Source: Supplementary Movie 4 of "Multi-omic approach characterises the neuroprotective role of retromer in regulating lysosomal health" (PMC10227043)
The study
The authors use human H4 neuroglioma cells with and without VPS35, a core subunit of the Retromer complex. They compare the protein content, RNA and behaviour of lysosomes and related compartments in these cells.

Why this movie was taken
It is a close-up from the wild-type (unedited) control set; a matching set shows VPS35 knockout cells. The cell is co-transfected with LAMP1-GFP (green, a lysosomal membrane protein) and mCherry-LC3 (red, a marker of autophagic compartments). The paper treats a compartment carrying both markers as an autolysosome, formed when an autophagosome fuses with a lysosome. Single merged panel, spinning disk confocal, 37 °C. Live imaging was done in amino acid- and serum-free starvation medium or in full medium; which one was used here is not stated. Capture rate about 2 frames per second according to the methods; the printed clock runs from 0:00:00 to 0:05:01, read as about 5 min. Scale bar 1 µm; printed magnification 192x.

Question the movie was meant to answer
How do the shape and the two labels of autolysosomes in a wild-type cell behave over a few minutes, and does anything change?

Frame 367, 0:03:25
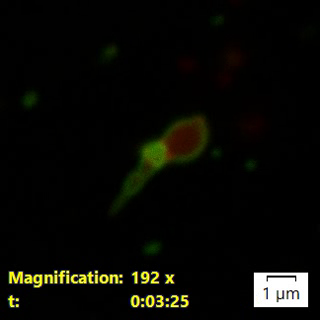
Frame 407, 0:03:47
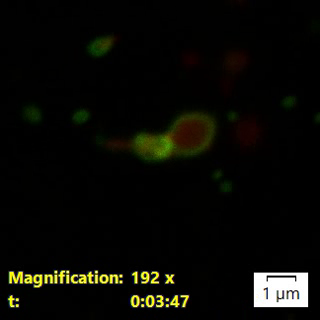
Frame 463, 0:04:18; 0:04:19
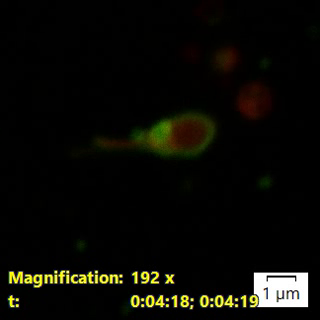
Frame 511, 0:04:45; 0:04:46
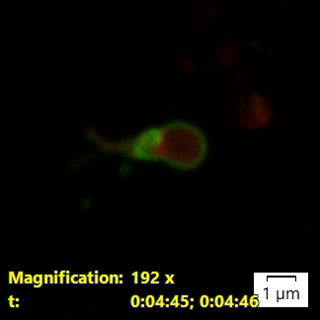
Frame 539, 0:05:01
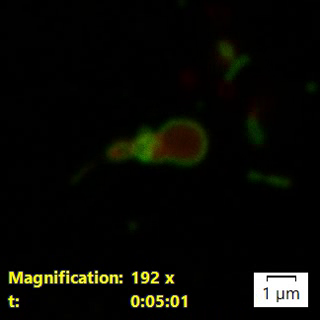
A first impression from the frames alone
The autolysosome extends an LC3-rich, LAMP1-poor tubule that later gains LAMP1 and is taken back into a lobe. Seen: a process with clear LC3 and weak LAMP1 emerges while the old LAMP1 tubule is still present. It lengthens to about 2 µm, swings, shows more LAMP1 late on, and by 5:01 is replaced by a LAMP1-rimmed, LC3-filled lobe. The earlier tubules of the same organelle were LAMP1-positive and nearly free of LC3. Established: lysosome reformation tubules are usually LC3-poor, and a sorting-nexin route for retrieving autophagosomal components from autolysosomes has been reported (PMC10968809). Inference: one organelle may export two tubule types in sequence, and the change in label ratio along the late tubule may be a change of identity. This would be of special interest in a Retromer study. Lumenal LC3 squeezed into a tube remains possible.

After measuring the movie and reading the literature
Autolysosome extends and reabsorbs an LC3-rich process
In one normal human cell, one digesting compartment put out a short arm rich in the autophagy marker LC3 and about two minutes later drew it back into a round lobe, but this single event does not show that the arm is a special sorting tubule.

This is one event in one organelle of one cell. The tests that would name the process (a lumenal tracer, sorting or fusion markers, simultaneous channels, a z-stack) are not available, so its identity is open.

The structure itself is real. The two channels, supplied separately, agree with the merge. An LC3 stub appears at the neck at about frame 369, beside the older LAMP1 tubule. It is bright by frame 403, reaches about 1.8 µm near frame 453 with large fluctuations, forms one arm of a Y at 501-527, and collapses by 533 into a LAMP1-rimmed lobe containing LC3.

Two descriptions need narrowing. 'LAMP1-poor' depends on the comparison: LAMP1 per length from frame 403 (144-335 grey units) is at least about that of the thin tubule (159), but below the organelle's earlier thick processes (491-639). And earlier processes were not always free of LC3. The long thin tubule was LC3-poor, yet when it thickened it filled with LC3 (ratio 0.57-0.71, frames 241-263). Later thick lobes did not (0.25-0.32, frames 310-381).

The new process falls from a ratio of 1.8 to about 0.7, unevenly (rho about -0.8). LAMP1 rises and LC3 falls. A change of identity is one reading. Focus is another: both labels start dim and broad, and a neighbouring body looks more LC3-rich when dim. But the process does not follow that neighbour frame by frame and the vacuole ratio is steady, so a focus cause is not shown for the later change.

My preferred reading, at about even odds, is that LC3-dense neck material is drawn into a LAMP1-bounded extension that rounds up again. LAMP1 is broader than LC3 across it, its ratio is near the vacuole's, and the organelle had done something similar before. Against this, its LAMP1 is lower and its peak ratio 2-3 times higher than in that earlier process, thickness did not predict filling, and a thin lumen-filled tube should be poorer in LC3 than the vacuole. A sorting tubule or a fusing autophagic element therefore remains possible.

The source paper does not discuss this process in the passages read. Fig. 7d shows an earlier moment. Supplementary Fig. 10 shows long LC3-positive tubules with patchy LAMP1 in fixed wild-type cells, the nearest known result. What is left as new is one live example of extension, ratio change and take-back. No independent repeat was found, and the knockout close-up is too crowded to show absence.

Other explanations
1. Separate LC3-sorting (retrieval) tubule, about 0.17. For: items (i)-(iv) above; LC3 in one arm of a fork beside a LAMP1-richer thin arm. Against: LAMP1 per length at least about that of the thin tubule; no detachment seen; 1 event; no sorting marker.
2. An LC3-positive autophagic element docking and fusing, LAMP1 spreading in, about 0.15. For: LAMP1 rises and LC3 falls; ends within a LAMP1 lobe; initial LAMP1 low. Against: first seen as a stub at the neck; no free element seen arriving, though arrival out of focus is possible.
3. Focus or axial colour offset as the main cause of the early ratio and apparent LAMP1 gain, about 0.18. For: both labels dim at f371-399; the neighbouring body has R/G about 4-5 when bright and 8-12 when dim; the thin distal piece also falls 0.6-0.8 to 0.4 and co-varies with the process (rho 0.66, noisy). Against: no frame-by-frame relation to the neighbour (rho 0.09, p 0.31; detrended -0.13); vacuole ratio has no trend (rho -0.03). It cannot account for the attached LC3-rich structure itself.
Unlikely: bleed-through (the LAMP1-bright compartment is a dark hole in red); sequential-channel motion (persists about 120 frames); bleaching alone (vacuole ratio stable).

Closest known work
Nearest: PMC10227043 (opened, source), Supp. Fig. 10. Same: H4 wild-type cells, LC3-reporter-positive tubules from autolysosomes, LAMP1 patchy. Differs: fixed, another reporter, no time course. Left as new: one live example in which an LC3-rich process changes label ratio and is taken back beside a thin LC3-poor arm.
PMC10968809 (opened; review): retrieval of syntaxin 17 from autolysosomes by SNX4/SNX5/SNX17 with Rab32/Rab38. Same: export of autophagosomal components. Differs: the passages read do not describe LC3-filled processes.
PMC6697732 (opened, LC3 passages): WHAMM in autolysosome tubulation; no LC3 content of tubules in the passages read.
PMC4585463 (opened): mTOR, VPS34-UVRAG and tubulation; nothing on LC3 in tubules returned.
Not opened, search abstracts only: PMC7888711 (SNX4 and ATG9A recycling), PMC7773396, PMC8632344, PMC10002637.
That classical reformation tubules are LC3-poor is recalled; the primary papers on it and on the recycler complex were not retrieved.

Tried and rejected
Focus shared with the neighbouring body as proven cause: no frame-by-frame relation, so not claimed; its early-frame positions in a check sat at the search border. Thickness alone as cause: rejected by thick, LC3-low lobes at f310-381. A strict 'not LAMP1-poor' statement: rejected, since LAMP1 is low against earlier thick processes. First vacuole finder failed in most frames; rim fit usable only where centred on the vacuole (f261-445, 510-538; amplitude 36-48). Automatic thin-part ratios are noisy, and that call stopped on an error after its main output. Profiles near the neck may include halo from the bright LAMP1 compartment. Red width is limited by chroma compression.

